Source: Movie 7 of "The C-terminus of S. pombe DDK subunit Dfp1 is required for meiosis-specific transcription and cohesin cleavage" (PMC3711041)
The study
The authors use a fission yeast mutant (dfp1-r35) that lacks the C-terminus of Dfp1, the regulatory subunit of the Hsk1 (Cdc7) kinase, to test what this part of the protein does in meiosis.

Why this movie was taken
It is the wild-type member of a set (wild type, dfp1-r35, rec12Δ) following the meiotic cohesin Rec8. Cells of opposite mating type were mixed, starved and imaged on an agarose pad at 25°C in asynchronous meiosis, so not every cell in the field need be in meiosis. Green is Rec8-GFP, merged with transmitted light; the paper does not explain the small dots in neighbouring cells. Methods for live imaging give nine z sections, 0.5 µm apart, deconvolved and projected. Single panel; printed clock 0:00:00 to 6:50:01, 42 frames, so about 10 min apart. Scale bar 10 µm.

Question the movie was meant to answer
How do the brightness and location of Rec8-GFP change over time in a cell going through meiosis, and when relative to the meiotic divisions?

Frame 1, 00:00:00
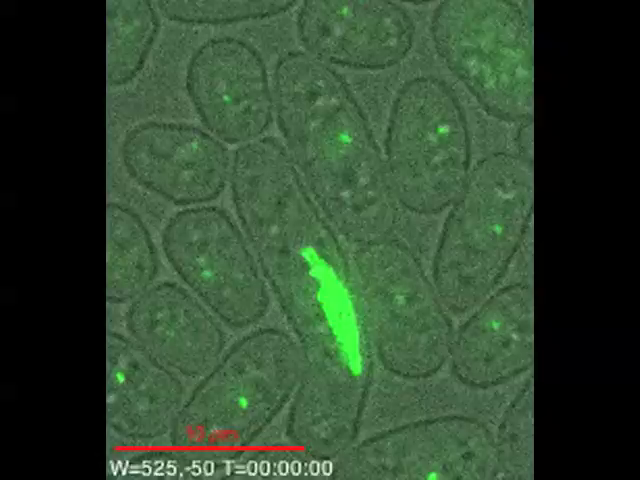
A fission yeast zygote is in meiotic prophase, its chromosomes loaded with the cohesin subunit Rec8. When starved cells of opposite mating type fuse, their nuclei merge and Rec8 replaces most of the mitotic subunit Rad21 in the rings that hold sister chromatids together. From other work, dynein on microtubules then drags the nucleus back and forth by its spindle pole body, with telomeres clustered there, helping homologues align and recombine. At anaphase I separase cleaves Rec8 along the arms, freeing homologues; Rec8 at centromeres, protected by Sgo1-PP2A, keeps sisters paired until anaphase II. Rec8-GFP therefore reports how much cohesin remains and where, and this probable wild-type cell sets the normal timing against which loss of the Dfp1 C-terminus can be judged.

Here the long central zygote holds one continuous Rec8-GFP mass, about 7 µm long, curved and tapered: the stretched "horsetail" nucleus, before either division. Rec8 apparently covers chromosome arms as well as centromeres, though display saturation hides any brighter centromeric foci. One frame cannot show movement or which end leads. Neighbouring cells lack this chromosome-wide signal, so they are not at the same stage; their small dots could be a little Rec8 at clustered centromeres or autofluorescence, and remain unexplained.

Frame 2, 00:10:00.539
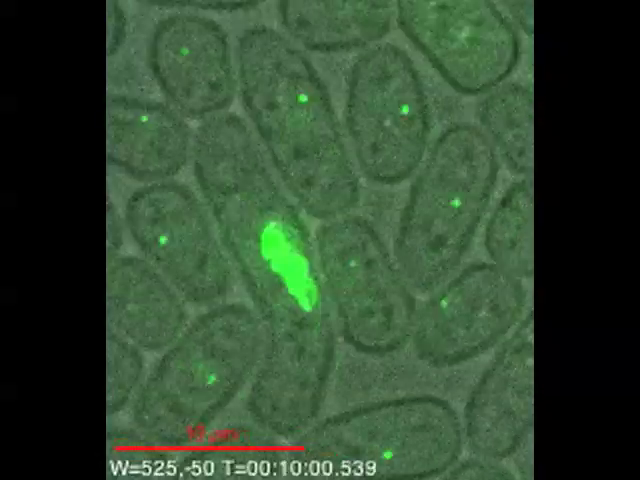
The zygote is still in meiotic prophase, its chromosomes full of Rec8 and its nucleus changing shape. The Rec8 mass has shortened from about 7 to 5 µm. One end has drawn back roughly 2 µm toward the cell middle, while the opposite end keeps nearly the same place but is now blunt and broad instead of thin. This reshaping supports the horsetail reading: dynein probably pulls the nucleus out by its spindle pole body, then it rounds up as the pull eases or reverses. In other work one sweep back and forth takes about ten minutes, so frames this far apart cannot give speed or direction.

The mass stays in one piece and its signal still saturates, so there is no sign of cohesin cleavage or division, although saturation could hide a modest change. Most neighbouring cells keep a single dot at about the same place, which fits clustered centromeres better than scattered autofluorescence but does not prove it.

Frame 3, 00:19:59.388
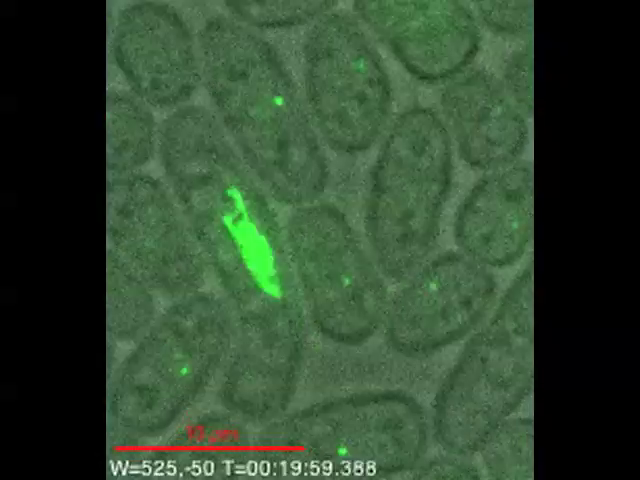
The zygote remains in prophase, and its nucleus has stretched again with Rec8 still along its chromosomes. After allowing for drift of the whole field, the tapered end has barely moved, while the blunt end has reached about 1 µm farther toward its cell tip, lengthening the mass from about 5 to 6 µm. Shortening followed by lengthening strengthens the horsetail interpretation of pulling and relaxation.

The extended end now splits into two thin strands with a Rec8-poor gap between them. These are probably cohesin-coated chromosome arms splayed at a trailing end, away from the telomere cluster, or chromatin bordering the nucleolus; neither is labelled. The strands still join one mass, so this is not homologue separation.

Dots in several neighbours have vanished and one has moved about 2 µm within its cell. This weakens my earlier argument for clustered centromeres from steady position, although a focus change could explain the losses.

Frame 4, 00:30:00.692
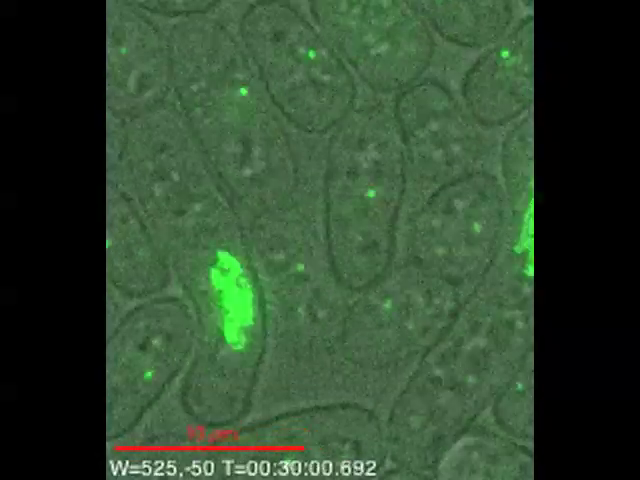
The zygote's whole nucleus has now travelled along the cell, the clearest sign yet of horsetail movement in prophase. Measured against the zygote's own outline to remove field drift, the tapered end has advanced about 2 µm toward its nearer cell tip and the forked end has followed by about 3 µm, so the Rec8 mass has shortened from about 6 to 5 µm and thickened. Dynein at the spindle pole body probably pulls from the tapered end, with the chromosome arms catching up behind. The two trailing strands have drawn together around small Rec8-poor gaps, so their splaying was reversible, and nothing suggests cohesin cleavage.

A second Rec8-filled nucleus has drifted in at the field edge, so at least one other cell is probably in prophase too. Single dots have reappeared in several neighbours as cell outlines sharpened, so the earlier losses were probably focus; the dots' identity remains open.

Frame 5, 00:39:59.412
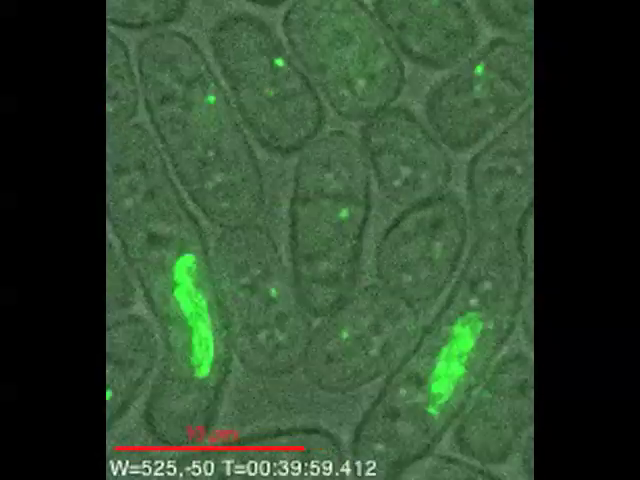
Both zygotes in view are in horsetail-stage prophase, their chromosomes still loaded with Rec8. In the first, the nucleus has stretched again: relative to its own cell outline, the tapered end has hardly moved, while the opposite end has extended about 1 µm back toward the cell middle. The Rec8 mass has therefore lengthened from about 5 to 6.5 µm and narrowed by about a quarter, so the same cohesin-coated chromosomes are being drawn out. The trailing gaps have closed, and faint lengthwise threads now run through it, probably chromosome arms drawn parallel by the pull. Since the stretch now came from the former rear, my guess that the tapered end leads is less secure.

The second zygote's nucleus, earlier cut off by the field edge, appears to have travelled some 6 µm along its cell, beyond field drift. That scale fits dynein hauling the whole nucleus along microtubules. Rec8 stays in one mass in each zygote, so there is still no sign of cleavage or division.

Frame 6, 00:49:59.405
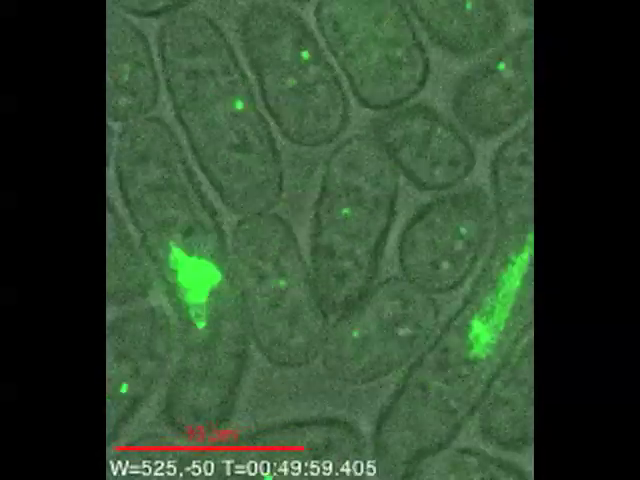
Both zygotes are still in horsetail-stage prophase, but their nuclei are now in opposite phases of the movement: one is stretched and travelling, the other recoiled. After removing field drift, the nucleus now cut off by the field edge has moved along its cell. Its front has advanced at least 4 µm and its rear about 3 µm, so the Rec8 mass has lengthened from under 6 to at least 7 µm. Its narrow front and broad, blunt rear suggest dynein pulling at the spindle pole body, with chromosome arms bunched behind.

In the other zygote, the chromosomes have gathered from a thin 6.5 µm rod into a mass about 4.5 µm long that bulges sideways, probably as the pull eased or turned. Rec8-poor gaps between strands at one end again suggest loosely spread arms.

The stretched nucleus looks dimmer and the compact one more solid, which crowding of the same cohesin could explain. Rec8 stays chromosome-wide, with no sign of cleavage or division.

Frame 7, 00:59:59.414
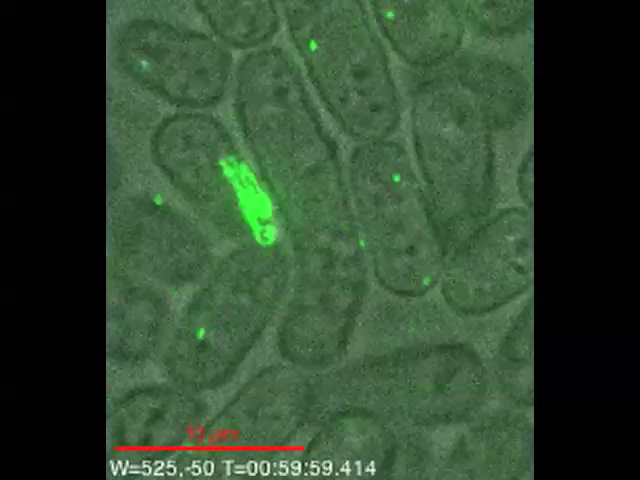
The zygote is still in horsetail-stage prophase, and its nucleus has come out of the recoiled state and moved along the cell. The field drifted so fast that the Rec8-GFP and transmitted-light images no longer register: several dots lie on cell edges, and shifting them together by about 2 µm returns most to cells that held them before. That correction puts the Rec8 mass back inside the same zygote, not the neighbour it seems to overlie. Measured against the dots, the nucleus has moved roughly 1.5 µm toward one cell tip and lost its sideways bulge, becoming a straighter rod about 5 µm long, probably as dynein pulled again.

Parallel threads at the leading end and a small ring at the rear are probably chromosome arms around Rec8-poor nucleoplasm or nucleolus, though deconvolution could exaggerate them. Rec8 remains chromosome-wide. The second zygote has drifted out of view.

My earlier outline-based distances, and the 2 µm dot movement, may include similar misregistration.

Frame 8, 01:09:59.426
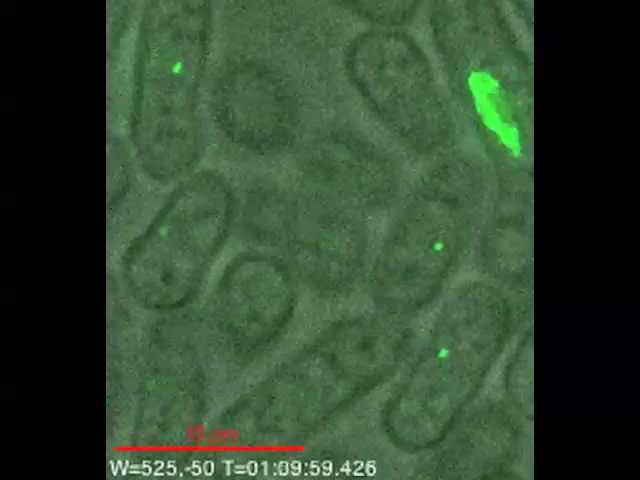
The zygote is still in horsetail-stage prophase, with Rec8 along all its chromosomes. The whole field has jumped more than 10 µm, but the neighbouring cell outlines and the dot in an adjacent cell still match, so this is most likely the first zygote rather than the second. Its nucleus now sits inside its own cell outline, which supports the earlier reading that it only seemed to overlie a neighbour.

After drift is removed, the nucleus shows little net travel and is still about 5 µm long, yet its chromosomes have rearranged. The end that carried the ring is now narrow and tapered, while the opposite, threaded end has become blunt and solid. The spindle pole body may now be pulling the other way, with the arms bunched behind, but without a pole or telomere marker this is a guess. The Rec8-poor gaps have closed, so they were again temporary. The Rec8 mass is undivided and saturated, with no visible cohesin loss at 70 minutes.

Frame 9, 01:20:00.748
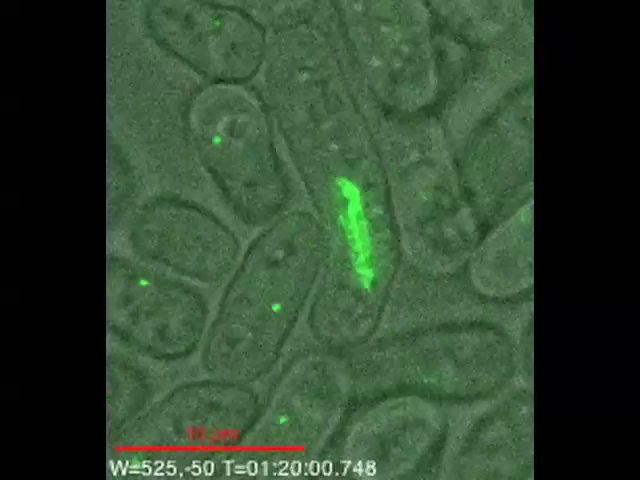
The zygote is still in horsetail-stage prophase, and dynein has probably just hauled its nucleus toward one cell tip. The neighbouring cells and two of their dots share the same field drift, which confirms that this is the same zygote. With that drift removed, the end that was narrow and tapered has led by about 4 µm, stopping roughly 3 µm short of the rounded cell tip. The blunt end has followed by about 2.5 µm, so the Rec8 mass has stretched from about 5 to 6 µm and thinned. This direction supports the earlier guess that the spindle pole body was pulling from the tapered end, though the pole remains unlabelled.

Rec8 now resolves into lengthwise threads, with one strand splayed alongside the middle and narrow gaps between them, probably chromosome arms drawn parallel, seen in sharper focus. Rec8 remains chromosome-wide in one undivided mass, so at 80 minutes there is still no sign of cleavage or of the first division.

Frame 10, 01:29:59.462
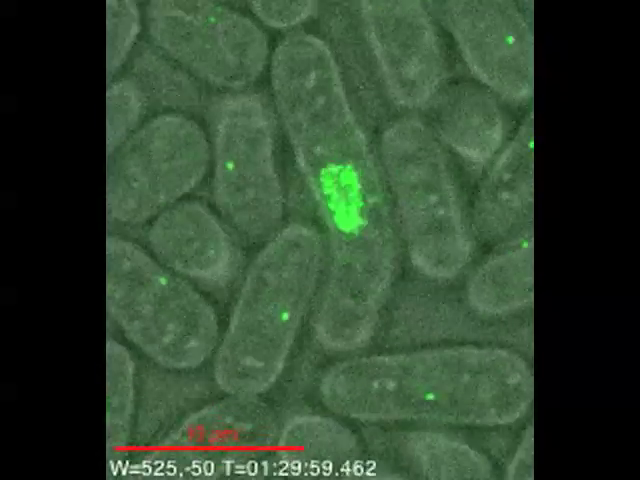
The zygote's nucleus has pulled back from the cell tip and gathered into the most compact Rec8 mass so far, at the middle of the cell. Allowing for modest drift, the end nearest the tip has retreated about 3 µm, while the opposite end has moved only 1-1.5 µm the same way. The Rec8 mass has therefore shortened from about 6 to 4 µm and widened by about half, to roughly 2 µm, while covering the same area. Its chromosomes have gathered in, with no visible loss of cohesin. Dynein's pull has probably eased or is reversing. In other work the nucleus rounds up at the cell centre when horsetail movement ends, before meiosis I, but earlier recoils here stretched out again, so this could be another pause.

Rec8 surrounds a poorer interior, probably nucleolus or loosely spread arms, with no separation of chromosomes. Sharper focus shows the zygote to be about 17 µm long and single dots in more neighbours, supporting focus as the reason that dots come and go.

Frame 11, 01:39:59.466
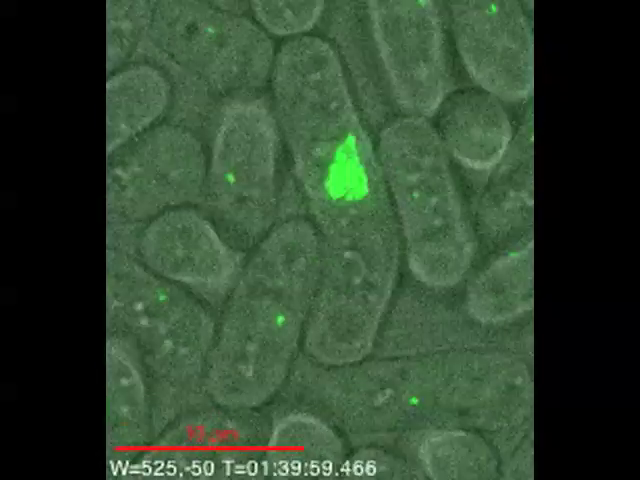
The zygote's nucleus is moving again, so the rounding at the last time point was probably a pause and not the end of horsetail movement. Judged against its own cell outline and the nearer dots, the Rec8 mass has shifted about 2 µm from the cell middle toward one tip. It stays about 3.5 µm long but is now a teardrop: the leading end has narrowed to a point and the rear is broad, a little over 2 µm wide. Dynein is probably pulling at the spindle pole body and telomere cluster in the pointed end, with chromosome arms bunched behind, though the pole is unlabelled.

The Rec8-poor interior has largely closed, leaving a faint lengthwise seam in the broad end, probably between neighbouring bundles of arms. The lobes remain joined and saturated, so this is not homologue separation, and no cohesin loss is visible at 100 minutes.

One neighbour's dot has moved about 2 µm within its cell, so at least some dots are mobile; their identity remains open.

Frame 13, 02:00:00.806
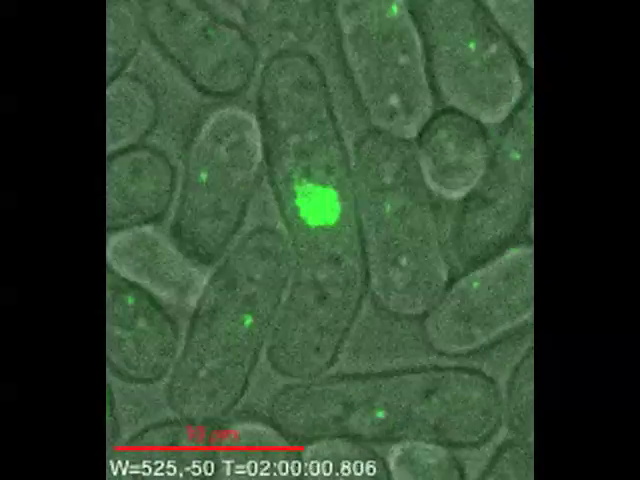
The zygote has probably stopped its horsetail movement and is approaching meiosis I. By about 1:50 its pointed end had drawn in and the nucleus had moved roughly 1 µm back to near the cell middle. Ten minutes later it is still there and still rounded. The Rec8 mass has shortened from about 3.5 to under 3 µm and is now about 2.8 by 2.3 µm, so no net pull along the cell is evident. The earlier rounding at 1:30 was followed by renewed movement by the next time point; this one has lasted longer, although two samples ten minutes apart could still miss a brief sweep.

In other work, dynein-driven pulling stops and the telomere cluster disperses before the meiosis I spindle captures the chromosomes; none of these is labelled here. Rec8 still fills one saturated mass. Its projected area has fallen by about 15% since 1:40 and has roughly halved since the start. Rounding up and compaction of the chromosomes could explain most of this, but a gradual loss of Rec8 hidden by saturation cannot be excluded. A small, dim, ragged corner may be loose chromosome arms, not homologue separation.

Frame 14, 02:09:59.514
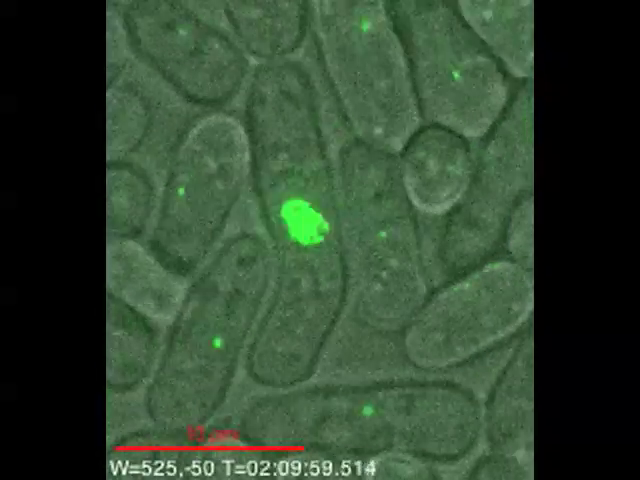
The zygote's nucleus remains parked at the cell middle for a third time point, which strengthens the case that horsetail movement has ended and meiosis I is near. With field drift removed, the Rec8 mass has moved only about 0.5 µm. It has changed from round to a slightly oval shape, about 3 by 2 µm, lying obliquely across the cell without a tapered leading end. Dynein pulling along the cell would be expected to draw out a point along the long axis, so this is more likely local rearrangement of the chromosomes, or the nucleus turning, than a new sweep.

The ragged corner seen at 2:00 is no longer distinct, and a small, dimmer lobe now sits on the opposite side, next to a Rec8-poor notch. Both are probably loose chromosome arms at the edge. The lobe stays attached, so this is not homologue separation. The mass covers much the same area and still saturates, so no cohesin cleavage is visible at 130 minutes, though a modest early loss could be hidden.

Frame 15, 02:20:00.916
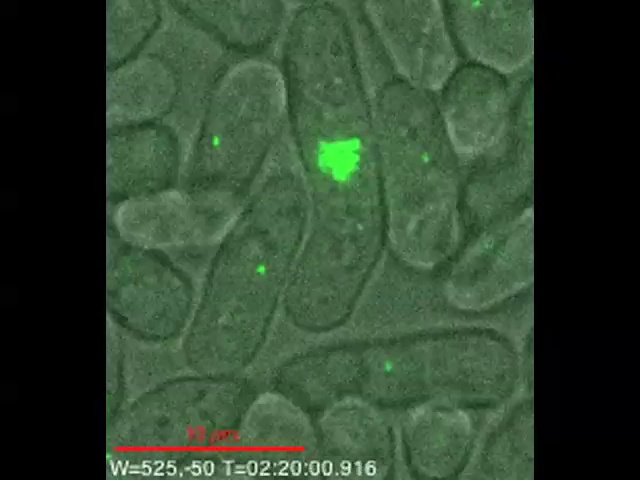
The zygote's nucleus is still parked near the cell middle, now for a fourth time point over about 30 minutes, so the end of horsetail movement is increasingly likely. With field drift removed, the Rec8 mass has shifted by no more than about 0.5 µm, and it has again drawn in, from an oblique oval of about 3 by 2 µm to a compact shield about 2.3 µm across. Its chromosomes now form a lobed, angular outline, with notches at the sides and blunt projections. The dim side lobe seen at 2:10 is no longer distinct.

Chromosomes condensing, or being captured by a meiosis I spindle, could give this shape. Fission yeast has three homologue pairs, but matching lobes to pairs would be a guess, since deconvolution and saturation roughen the edge and neither spindle nor centromeres are labelled.

Rec8 stays in one saturated mass of similar area, so neither homologue separation nor cohesin cleavage is visible at 140 minutes.

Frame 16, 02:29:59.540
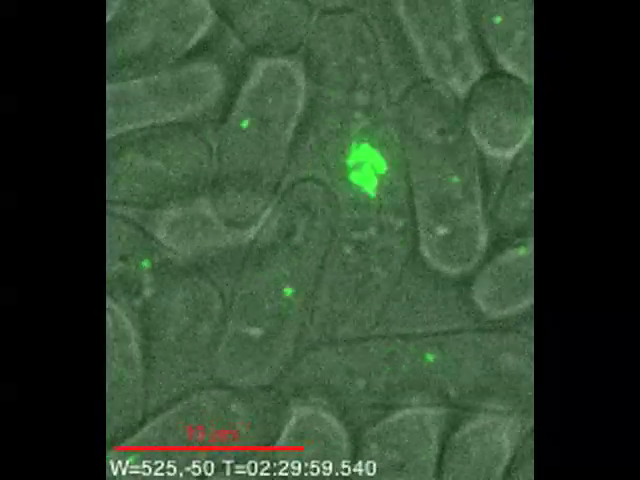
The zygote's nucleus stays parked near the cell middle, now for about 40 minutes, but its Rec8-coated chromosomes have opened into two main lobes. With field drift removed, the Rec8 mass has moved less than about 0.5 µm, while lengthening along the cell from about 2.3 to 3 µm. Rec8-poor clefts cut in from both sides, leaving the lobes joined by a central bridge.

Homologue pairs being pushed and pulled by a forming meiosis I spindle could produce this, as could loose arms rearranging around the nucleolus. Similar gaps closed again during prophase, and the lobes are not moving apart as separate masses, so anaphase I is not established. Rec8 covers much the same area and still saturates, so no cleavage is visible at 150 minutes.

Dots in neighbouring cells have shifted by up to about 1 µm in different directions, which shared misregistration cannot explain; this strengthens the case that they are mobile.

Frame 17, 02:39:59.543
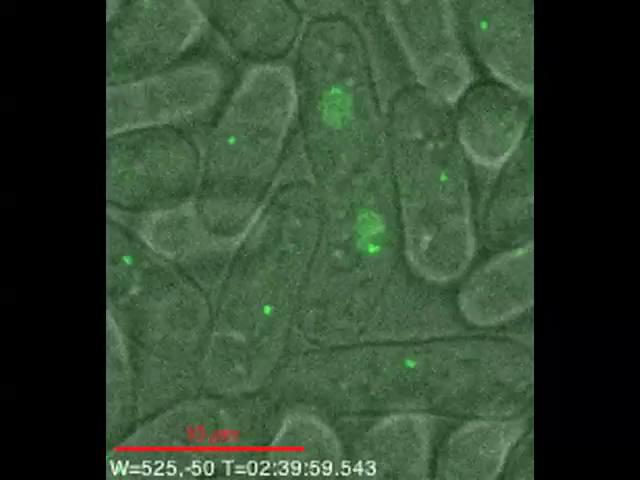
The zygote has gone through anaphase I since the last time point: its single Rec8 mass has become two nuclei about 7 µm apart along the cell, placed almost evenly either side of where the parked nucleus lay. Most of the chromosome-wide Rec8 has gone in the same ten minutes, a drop of at least about fivefold since the earlier signal was saturated, while neighbours' dots stay bright, so bleaching or focus loss is an unlikely cause. Separase has probably cut arm cohesin, releasing the homologues for the spindle to separate, though the order of cleavage and movement fell between samples.

Each nucleus, nearly 3 µm long and 2 µm wide, keeps a dim, diffuse signal, perhaps cleaved Rec8-GFP fragments or residual cohesin. A brighter spot sits at the poleward end of each, strong in one and weaker in the other. This fits Sgo1-PP2A-protected centromeric Rec8 leading toward the poles and still joining sisters, although centromeres are unlabelled. The two lobes at 2:30 may therefore have been homologues already under spindle tension.

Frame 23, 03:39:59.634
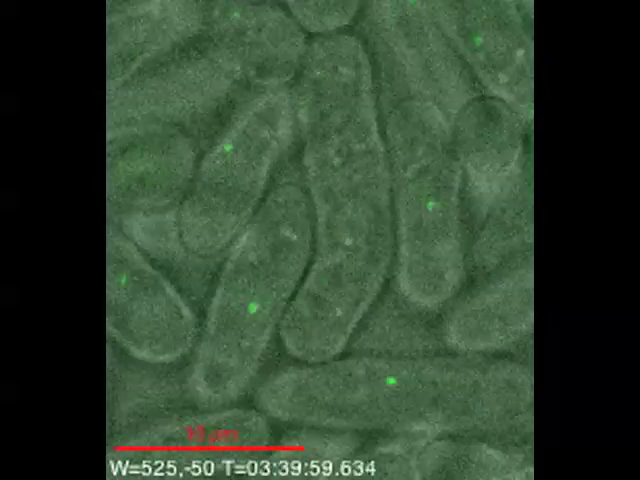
The zygote has finished anaphase I, held Rec8 at a single spot in each nucleus through the gap between divisions, and then apparently lost it at anaphase II. By 2:50 the diffuse nuclear signal had gone, leaving one dot per nucleus, nearly 14 µm apart near opposite cell ends, so the spindle had probably kept elongating. The dots then drifted back, to about 12 µm by 3:00 and 10-11 µm by 3:20, probably as nuclei relaxed after spindle breakdown. One dot faded to a faint smear at 3:10, when a neighbour's dot dimmed too, and both recovered, so that was probably focus. The zygote's dots persisted until 3:30, as expected of clustered centromeres where Sgo1-PP2A protects Rec8 and sisters stay joined.

By 3:40 neither dot is distinct, about an hour after arm Rec8 fell. Separase has probably cut the centromeric pool. Neighbours' dots stay bright, arguing against bleaching, but focus has shifted and this is one time point. No spindle or four-nucleus stage is visible, so anaphase II is inferred.

The neighbours' dots resemble the zygote's dots, which modestly revives the centromere explanation.

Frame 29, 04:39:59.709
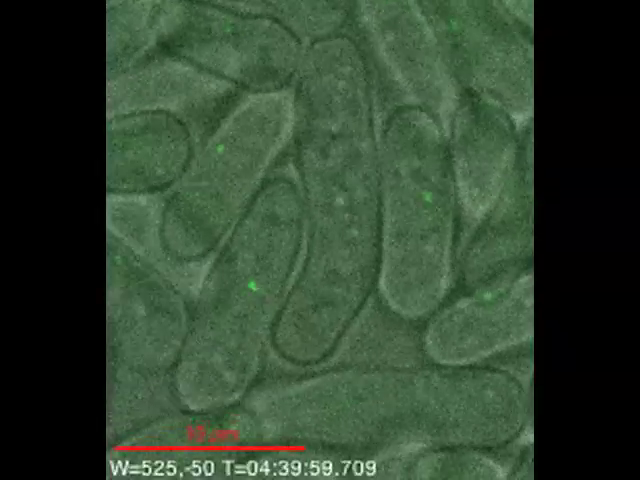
The zygote has kept no distinct Rec8 focus for the whole hour since its two dots disappeared, so loss of its centromeric cohesin looks lasting. Dots in several neighbours stay visible through the same focus changes, making bleaching or a brief focus shift less likely explanations for the loss. Separase has probably removed the protected Rec8 at anaphase II, freeing the sister chromatids, and no new Rec8 has visibly loaded afterwards. The division itself remains inferred, because chromosomes, spindle and nuclei are unlabelled.

The zygote's outline is intact and its cytoplasm granular, but no spores can be made out two hours after anaphase I. Spore walls may still be too immature to see.

The neighbours' dots still call for some caution: one dims, returns and is missing at the last two time points, while another cell's faint dot comes and goes, probably with focus. In other work Rec8 sits at centromeres before premeiotic replication, so these could be starved cells waiting to mate, but that is a guess.

